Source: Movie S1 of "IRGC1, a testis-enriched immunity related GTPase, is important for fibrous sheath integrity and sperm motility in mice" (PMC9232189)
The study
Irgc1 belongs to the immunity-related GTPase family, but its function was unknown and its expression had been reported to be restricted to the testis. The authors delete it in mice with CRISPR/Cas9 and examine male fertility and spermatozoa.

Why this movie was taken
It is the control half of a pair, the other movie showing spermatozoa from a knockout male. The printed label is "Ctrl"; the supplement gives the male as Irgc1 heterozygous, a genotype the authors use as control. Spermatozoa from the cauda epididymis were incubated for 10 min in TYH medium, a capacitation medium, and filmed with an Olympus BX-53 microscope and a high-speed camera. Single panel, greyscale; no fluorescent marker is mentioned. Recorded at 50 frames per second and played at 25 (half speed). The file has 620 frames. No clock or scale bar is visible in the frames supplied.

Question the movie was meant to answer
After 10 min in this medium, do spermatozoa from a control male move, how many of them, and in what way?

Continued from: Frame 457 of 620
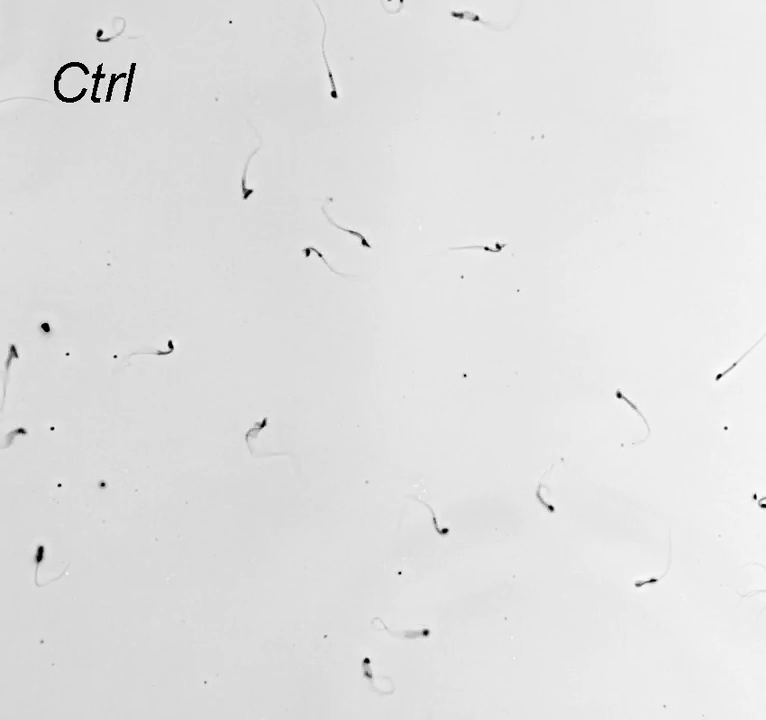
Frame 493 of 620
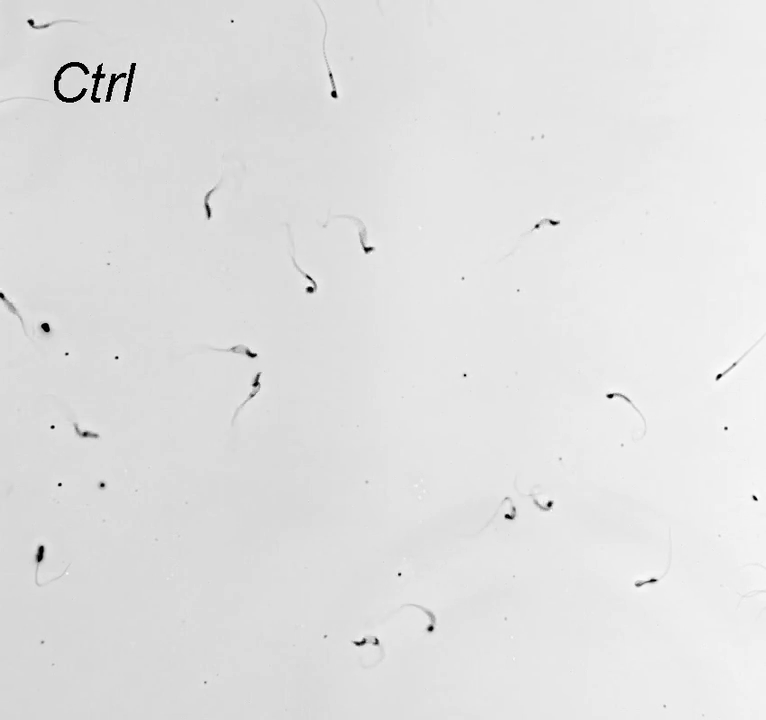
One control sperm low in the field now beats in a way that resembles hyperactivation. It folds, faces down, faces up and folds again with little net gain over probably about 0.36 s, continuing its coiling for about 0.8 s in all. This is not a new state: the same cell looped with almost no net gain for about a second early in the movie, then travelled more than a body length before coiling again. Persistently one-sided bending, from dynein asymmetry or from failing to roll, could cause such bouts, but one cell cannot establish hyperactivation. Beside it the tethered cell's tail still swings about a head that does not move, which keeps attachment to the glass the simplest reading.

In contrast, a mid-left swimmer flicks its head to alternate sides and advances about three-quarters of a body length, as expected of nearly balanced bends. The cell it approaches closes into a loop, then extends. Another swimmer beside the tip-held cell coils and turns counterclockwise within probably 0.2 s.

A lower swimmer reaches the curled cell, but contact cannot be distinguished from overlap. The curled and tip-curled cells still flex without travelling; the straight-tailed cells stay still.

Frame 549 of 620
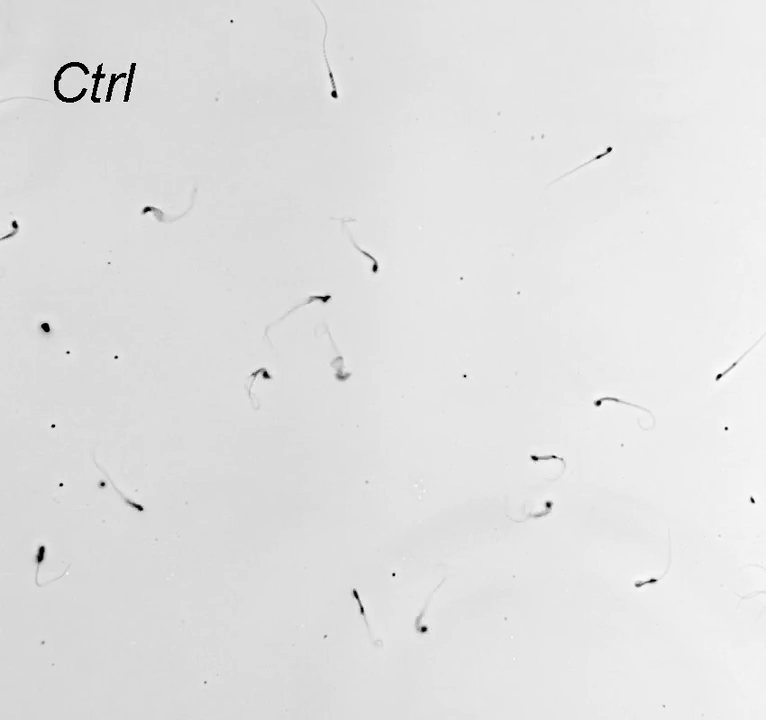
Over probably about 0.56 s, the low-field cell with hyperactivation-like beating changes its behaviour: it keeps folding and coiling for most of the interval, then extends, having gained only about half a body length. Its deep bending has now recurred for roughly 1.3 s, longer than a single turn needs, but one extended shape cannot show whether the bout has ended. The tethered cell beside it sweeps its tail around a fixed head as before.

Other control sperm keep travelling. A left-side cell's head swings between two directions, probably about every 0.2 s, as it advances most of a body length, consistent with alternating dynein activity. A right-side cell folds, turns and then extends along a new course, so folding again precedes travel.

The swimmer that reached the curled cell crosses it and pulls away, so they were not bound. The curled cell stays in place, the tip-held cell creeps forward slightly, the tip-curled cell turns further counterclockwise with little travel, and the straight-tailed cells remain still.

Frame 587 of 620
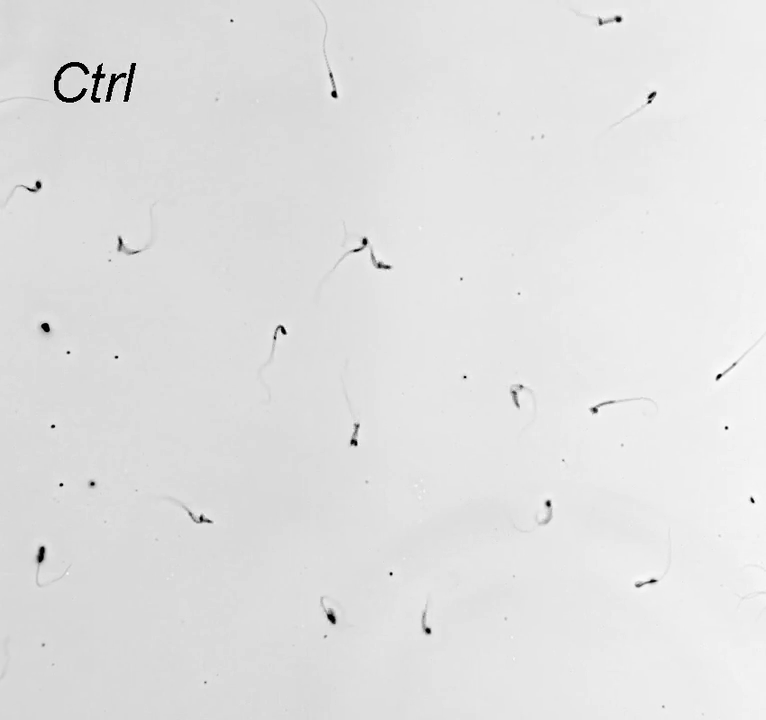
Over probably about 0.38 s, one forward-moving control sperm displaces a particle backward as its tail passes. In the lower left, this cell flicks its head to alternate sides and advances about two-thirds of a body length. The particle beside its tail shifts back by about a tenth of a body length, then stops once the tail has moved on, while neighbouring particles stay put. This fits fluid driven backward by the beat, although the tail may have touched the particle. A mid-field swimmer likewise keeps its downward course for about three-quarters of a body length, fitting nearly balanced dynein activity.

The hyperactivation candidate's extension was only a pause: it folds again and turns counterclockwise from heading up to heading down, with little net gain. Its bout has now lasted about 1.7 s, but it is still one cell.

The slow tip-held sperm, now at mid-field, swings its head while its hooked distal tail hardly moves; a swimmer now overlaps it. The curled cell still beats in place, and the straight-tailed cells remain still.

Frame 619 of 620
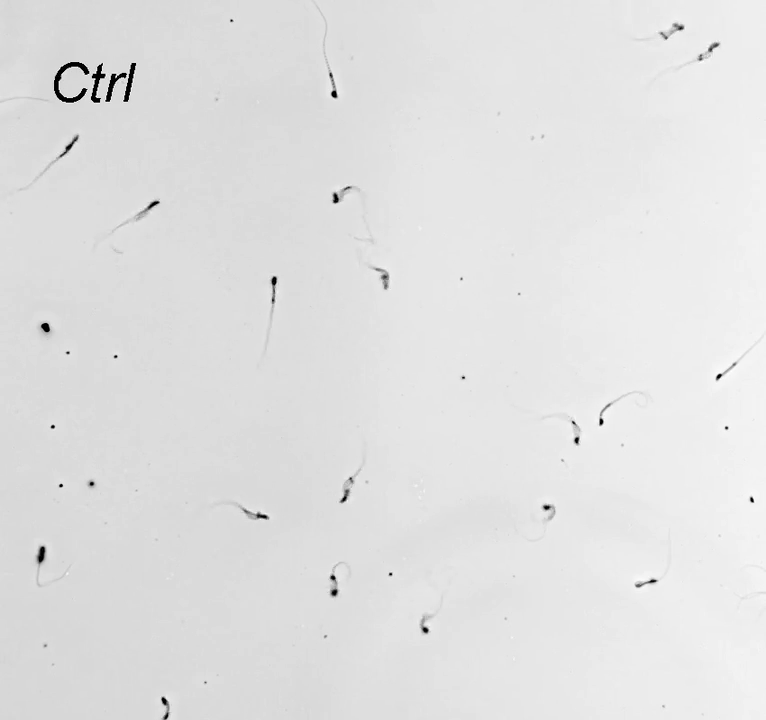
The control sperm end the movie still beating vigorously, most of them turning that beat into travel. Over probably about 0.32 s, roughly ten cover about half to three-quarters of a body length on different headings. The mid-field downward swimmer straightens twice, probably about 0.2 s apart, in keeping with the earlier rhythm. Turning persists: an upper-left cell folds and extends while swinging clockwise through about half a turn, and a right-side cell closes into a ring, opens and sets off on a new course.

The hyperactivation candidate again goes from head up to head down, counterclockwise, gaining about a quarter body length; its bout now approaches 2 s. The overlapping mid-field pair move their heads apart, but their tails still overlap, so binding is unresolved.

Three sperm beat without travelling and about four stay still. After 10 min, then, most control sperm show activated, progressive motility with intermittent sharp turns; widespread sustained hyperactivation is not shown.

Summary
Control sperm swim when dynein motors slide axonemal microtubules and send bends down the flagellum. This machinery and its activation by bicarbonate, cAMP and PKA are known from other work, not shown here. If every second frame is a repeat, the movie covers about 6.2 s. From the first 0.4 s, most sperm swam independently on different headings, with bends returning to the same side roughly 5-6 times per second. Bends that nearly offset one another gave steady travel, as in a cell covering almost two body lengths between 2.7 and 3.5 s. Deep one-sided folds swung cells onto new headings, often within 0.1-0.2 s, and travel resumed as they opened. Transient dynein asymmetry may explain this, but so may rolling: other mouse sperm that roll at each beat go straight, and sparse rolling turns them abruptly [PMC4354980]. One low-field cell folded with little gain from about 4.1 s to the end, as it had between about 1 and 2 s. Three sperm beat without travelling: the tethered, curled and tip-curled cells. The tip-held cell crept slowly, and about four stayed still. Crossing sperm nearly always separated, though one swimmer pushed a motionless cell round by about 20 degrees.

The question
Yes, control sperm move. In this field, about three-quarters to four-fifths beat and roughly 60-65% progress: about 15 of 23 early on (frames 1-37) and about 12 of 19 at the end (frames 587-619), counting the slow tip-held cell and the folding low-field cell. They show activated, progressive motility with intermittent sharp turns (frames 89-269 and 347-411). Still cells beside swimmers rule out drift as the cause. The movie answers clearly whether they move, and partly how many and in what way. Swimmers enter and leave, only one field is shown, and without a scale or confirmed frame timing, speeds are uncertain. Widespread hyperactivation is not shown, and this movie alone cannot reveal what Irgc1 does.

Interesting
1. The tip-curled sperm is almost still until about 0.8 s (frame 81), then starts beating and turns counterclockwise through roughly 300 degrees over the movie. The curled cell also spins counterclockwise, about two turns around its fixed head, while the tethered cell's tail works round clockwise. Tethered mouse sperm elsewhere spin in a direction set by which side of the head faces the viewer [PMC4354980]. Onset and rotation are fairly certain, the cause is not. Test: resolve head orientation at higher magnification, and compare non-stick glass.

2. The curled and tip-curled cells beat about 9-10 times per second, whereas travelling cells sampled hook to the same side every 0.16-0.2 s. Cells that do not travel may truly beat faster, or swimmers may roll at each beat, so that a same-side bend returns only every second beat, as described elsewhere [PMC4354980]. Confidence is good for the two stationary cells, moderate for swimmers. Test: trace flagella and head orientation at 200 frames per second or faster.

3. One sperm alternates between folding in place (about 1-2 s and 4.1-6.2 s) and travelling (about 3-4 s), and several others have a second of little net gain. Such bouts may be early hyperactivation, skipped rolls or hindrance by the glass. Confidence is low; net progress alone cannot decide, since hyperactivated mouse sperm can keep the same ratio of progress to path [PMC4354980]. Test: film from 10 to 90 min with calcium imaging, comparing CatSper-deficient sperm.

